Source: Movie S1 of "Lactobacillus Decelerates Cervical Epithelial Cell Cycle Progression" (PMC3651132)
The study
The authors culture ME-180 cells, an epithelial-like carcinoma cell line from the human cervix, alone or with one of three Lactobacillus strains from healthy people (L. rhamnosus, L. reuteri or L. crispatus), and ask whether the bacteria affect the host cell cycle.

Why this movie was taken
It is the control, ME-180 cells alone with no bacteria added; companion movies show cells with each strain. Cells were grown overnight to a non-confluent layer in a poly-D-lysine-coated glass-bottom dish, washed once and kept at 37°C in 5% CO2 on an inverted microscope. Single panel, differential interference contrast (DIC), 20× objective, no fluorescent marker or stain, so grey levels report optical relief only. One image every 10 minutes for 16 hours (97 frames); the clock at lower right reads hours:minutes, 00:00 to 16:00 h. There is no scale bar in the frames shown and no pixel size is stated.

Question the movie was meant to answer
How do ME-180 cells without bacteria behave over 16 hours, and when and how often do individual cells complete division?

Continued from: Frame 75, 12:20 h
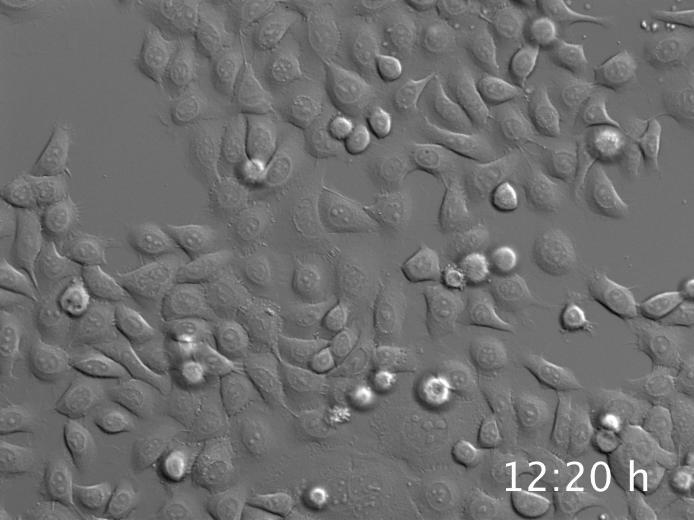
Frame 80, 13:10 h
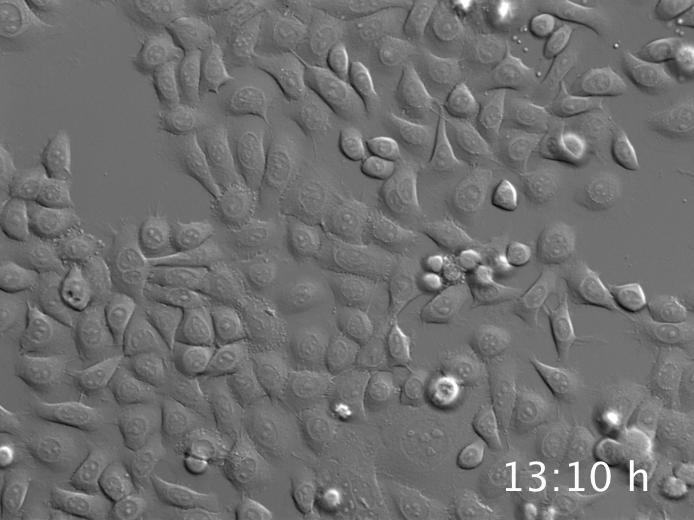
Mitosis clusters around the island's dead-looking body, where three attached neighbours divide within about 20 minutes. The two already round at 12:20 cleave by 12:40. The third, angular at 12:20, is a sphere by 12:40 and two tall daughters by 13:00, so all three keep the usual pace. In zebrafish epidermis dying cells can stimulate division of their neighbours [PMC6400930], but here chance or shared ancestry would explain it equally well. The upper-right sphere also divides by 12:40.

Re-adhesion finally catches up. The 10:30 lower-central daughters flatten one after the other by 13:10, about 160 minutes after cleavage, so their delay did not prevent respreading. The left broad cell's daughters and the lagging upper-left sister flatten too. The tall, bright lower-left cell that became an irregular blebbing mass at 05:50 also lowers from 12:30, exposing a nucleus within a beaded fringe and a smaller lobe beside it, so that mass survived.

The right-hand spiky cell respreads undivided, another reversible contraction. The right-hand broad cell stops blebbing vigorously and becomes cavity-like without splitting, suggesting arrest or degeneration. A very broad cell at lower right contracts into a huge smooth body from 12:50, possibly entering mitosis. The small bleb cluster condenses further, supporting apoptosis, while the far-left cell is tapering out again, cavities intact.

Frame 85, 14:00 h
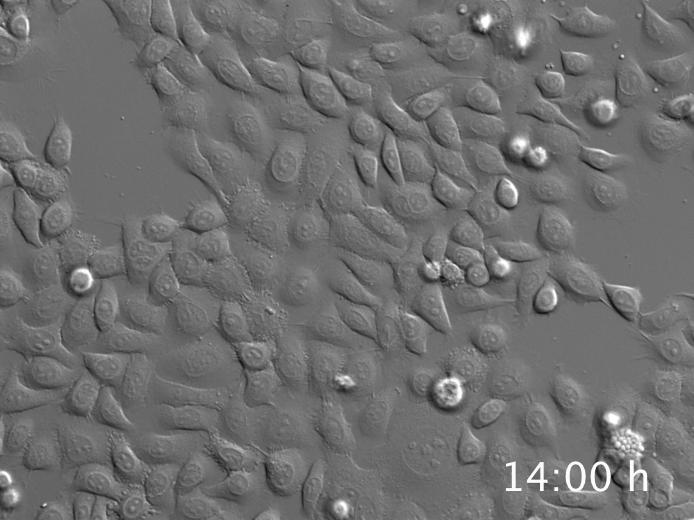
The population mostly re-adheres now, and sisters again do so out of step. In all three island pairs one daughter flattens first: in the right-hand pair by 13:20, in the other two by about 13:40. Its sister shows a nucleus by 13:50 in the middle pair but is still tall at 14:00 in the outer two. The upper-sheet pair finally spreads by about 13:40, roughly two hours after cleavage. The lower-left cell that had blebbed for hours is flat by 13:30, and the smaller body beside it also shows a nucleus by 13:50, so both are living cells; the small one may be a late or unequal sister.

The right-hand cavity-like cell turns irregular at 13:20 and is two tall spheres by 13:40, so arrest now looks less likely than late cleavage, though neither sphere has respread to confirm viable daughters.

New candidates for mitosis appear: an upper-right cell rounds by 13:20 but is still single at 14:00, and a cell right of the island rounds between 13:50 and 14:00. The far-left cell contracts by 13:30, blebs, and is a smooth sphere at 14:00.

The very broad lower-right cell, contracted since 12:50, erupts into dense blebs by 13:30 without dividing and stays that way for half an hour, probably dying by apoptosis, perhaps from within mitosis, though blebbing here has sometimes reversed.

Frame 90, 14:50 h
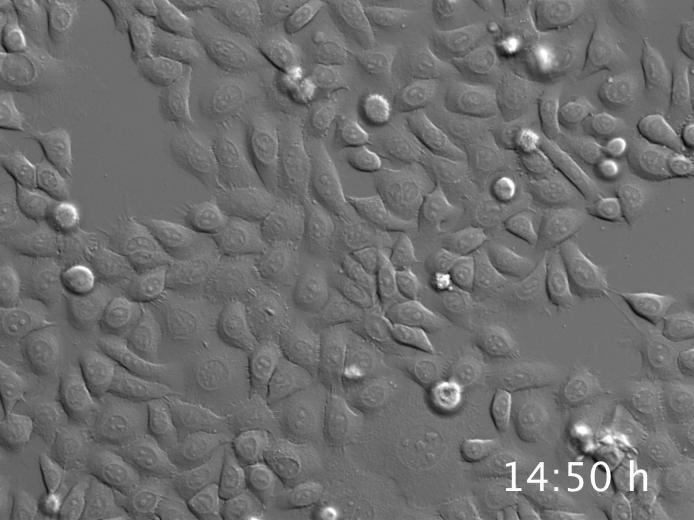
Division, respreading and death run side by side. The upper-right cell round since 13:20 stays single to 14:30 and is two tall daughters by 14:40, about 80 minutes after rounding, so its spindle probably took longer than usual to satisfy the checkpoint. An upper-sheet cell goes faster: compact at 14:10, a sphere by 14:20, it roughens and appears as two blebbing lobes by 14:50. Beside the left-hand sheet, the far-left cell has stopped blebbing and been a smooth sphere since 14:00, its cavities reduced to faint pits; it is undivided after 50 minutes, so mitosis and another contraction are both possible. A neighbour above it has been round since 14:30.

The cell right of the island respread singly soon after 14:10, so its rounding was reversible contraction, not mitosis. One product of the late-cleaving cavity-like cell flattens by 14:30, favouring genuine division, while its sister stays tall and blebbing. The lagging island sisters spread by about 14:30.

The bleb-covered lower-right cell collapses into a ragged mass without recovering, strengthening the case for apoptosis, perhaps with the membrane now failing. The island's dead-looking body condenses too.

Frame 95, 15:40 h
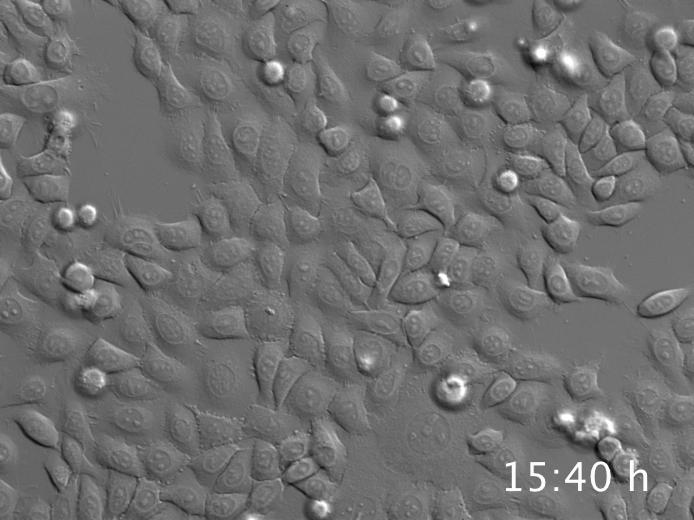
The sheet is still dividing on an uneven schedule near the end of the recording. Of the two spheres beside the left-hand sheet, only the upper cleaves, between 14:50 and 15:00, about 30 minutes after rounding. The lower one, the far-left cell, stays single: the second sphere beside it at 15:00 is a flat neighbour pulling in, which is blebbing by 15:10 and irregular by 15:40. The far-left cell turns angular with a visible nucleus by 15:20 to 15:30, so even its smooth, hour-long rounding looks like contraction rather than mitosis.

An upper-sheet sphere, already round at 14:50, roughens from 15:10, elongates by 15:30 and is two tall daughters by 15:40. Its blebbing neighbour proves to be a genuine pair: both products smooth by about 15:10, and one is flattening by 15:40 while its sister stays tall.

The persistently blebbing product of the late-cleaving cavity-like cell apparently smooths by 15:10 and lies flat with a nucleus by 15:30, so that division probably yielded two viable daughters.

Above it, an elongated cell pulls in by 15:20 and is a fringed sphere by 15:30, probably entering mitosis. A left-margin cell rounds by 15:20, then becomes blebbing and granular, leaving cleavage or death open. The island's dead-looking body shrinks further, consistent with apoptosis.

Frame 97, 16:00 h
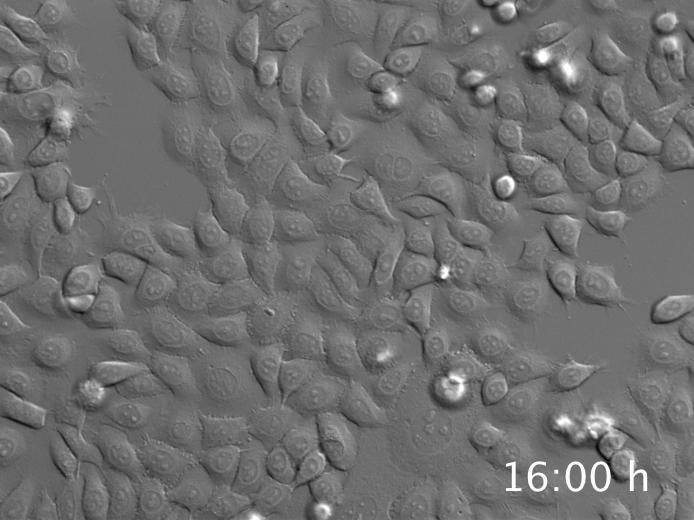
The ME-180 cells are still dividing and re-adhering when the recording ends, with no sign of population-wide arrest. The upper-sheet sphere, probably the fringed one noted at 15:40, is whole at 15:50 and two tall lobes by 16:00, about 30 minutes after rounding. An upper-right sphere also appears to split by 15:50. Beside the left-hand sheet, two tall daughters taper and flatten within 20 minutes. Below them the far-left cell respreads with a single clear nucleus, undivided after 16 hours, while its rounded neighbour is a bright, irregular wedge without a clear daughter pair. The left-margin blebbing cell has not cleaved, so its fate stays open, and the lower-right ragged mass never recovers. The pitted round cell of the lower group also ends as it began, tall and undivided.

A broad flat central cell holds two apposed nuclei, and another at the edge of the left-hand sheet does too, perhaps after failed cytokinesis, a plausible source of the giants seen earlier.

For the bacteria-free baseline, most followed cells cleave 20 to 50 minutes after rounding, with some much slower. Respreading is far more variable, and rounding alone would overcount mitoses.

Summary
ME-180 cells grow as a loose, motile epithelial sheet. At 00:00 most are flat interphase cells with visible nuclei and nucleoli, separated by wide gaps. Individual cells then pull in, round up, cleave and respread on their own schedules, probably as cortical tension and adhesion change. An early example rounds by 00:50 and cleaves by 01:20. Divisions recur throughout, including a cluster at 07:20-07:50 and three neighbouring divisions at about 12:30-13:00.

Most followed cells take 20-50 minutes from rounding to cleavage, but several take 60-110, and one small cell looks round for over three hours before dividing at 08:30. Respreading ranges from about 20 minutes to more than two hours, often with one sister ahead. A few very large cells divide into several products. Some cells round or bleb and then recover undivided, while a few probably die, such as the very broad lower-right cell that contracts at 12:50, erupts into blebs by 13:30 and stays ragged. By 16:00 cells show relief over nearly nine-tenths of the field, up from roughly two-thirds, probably through division and spreading, and mitosis continues.

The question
The movie answers partly. It clearly shows that cells without bacteria keep completing division for 16 hours: daughter pairs appear at 01:20, 05:10, 08:10, 12:40 and 16:00, among many others. Rounding to cleavage usually takes 20-50 minutes, give or take the 10-minute sampling, though some cells took about 80 to 110 (13:20-14:40 in one).

How often is less certain. About fifty divisions can be picked out, but that is not an exhaustive count, cells enter and leave the field, and I followed no cell through two successive divisions, so cycle length stays unknown. Rounding alone would overcount mitoses, and a first reversible rounding does not exclude a later division. No bacterial layer appears here; any bacterial effect requires the companion movies.

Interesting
Very large cells may divide multipolarly. One rounded by 03:20 and formed three or four lobes by 05:10, most flattening by 07:10; a broad left-hand cell formed three nucleated daughters between 07:50 and 08:30; a third giant, partly outside the field, made at least two lobes. Yet another very broad cell divided two ways by 08:40. Polyploidy with extra centrosomes, which drive multipolar division when not clustered [PMC6422193], could explain this, as could failed cytokinesis earlier. Fairly confident in the three-way division, not its cause; image tubulin, centrin and DNA live, then follow the products.

Respreading is timed separately from cleavage. The 10:30 pair stayed tall for up to 160 minutes, and sisters often flattened out of step. Unequal adhesion or contact with neighbours could set this. Confident in the delay, not its cause; image paxillin and actin, and vary substrate coating and density.

Rounding and blebbing can be reversible for hours. The far-left cell blebbed and recovered repeatedly around internal cavities, was a smooth sphere for about an hour from 14:00, then respread with a single visible nucleus by 16:00 without dividing. A lower-left cell that became a blebbing mass by 05:50 flattened with a nucleus by 13:30. Interphase cells can also round when they lose part of their adhesion [PMC10165398]. Unstable cortical contractility, sublethal stress or an engulfed neighbour are possible. Confident it is not prompt death, unsure of mechanism; combine caspase and membrane-integrity reporters with ROCK inhibition, and label membranes to detect engulfment.

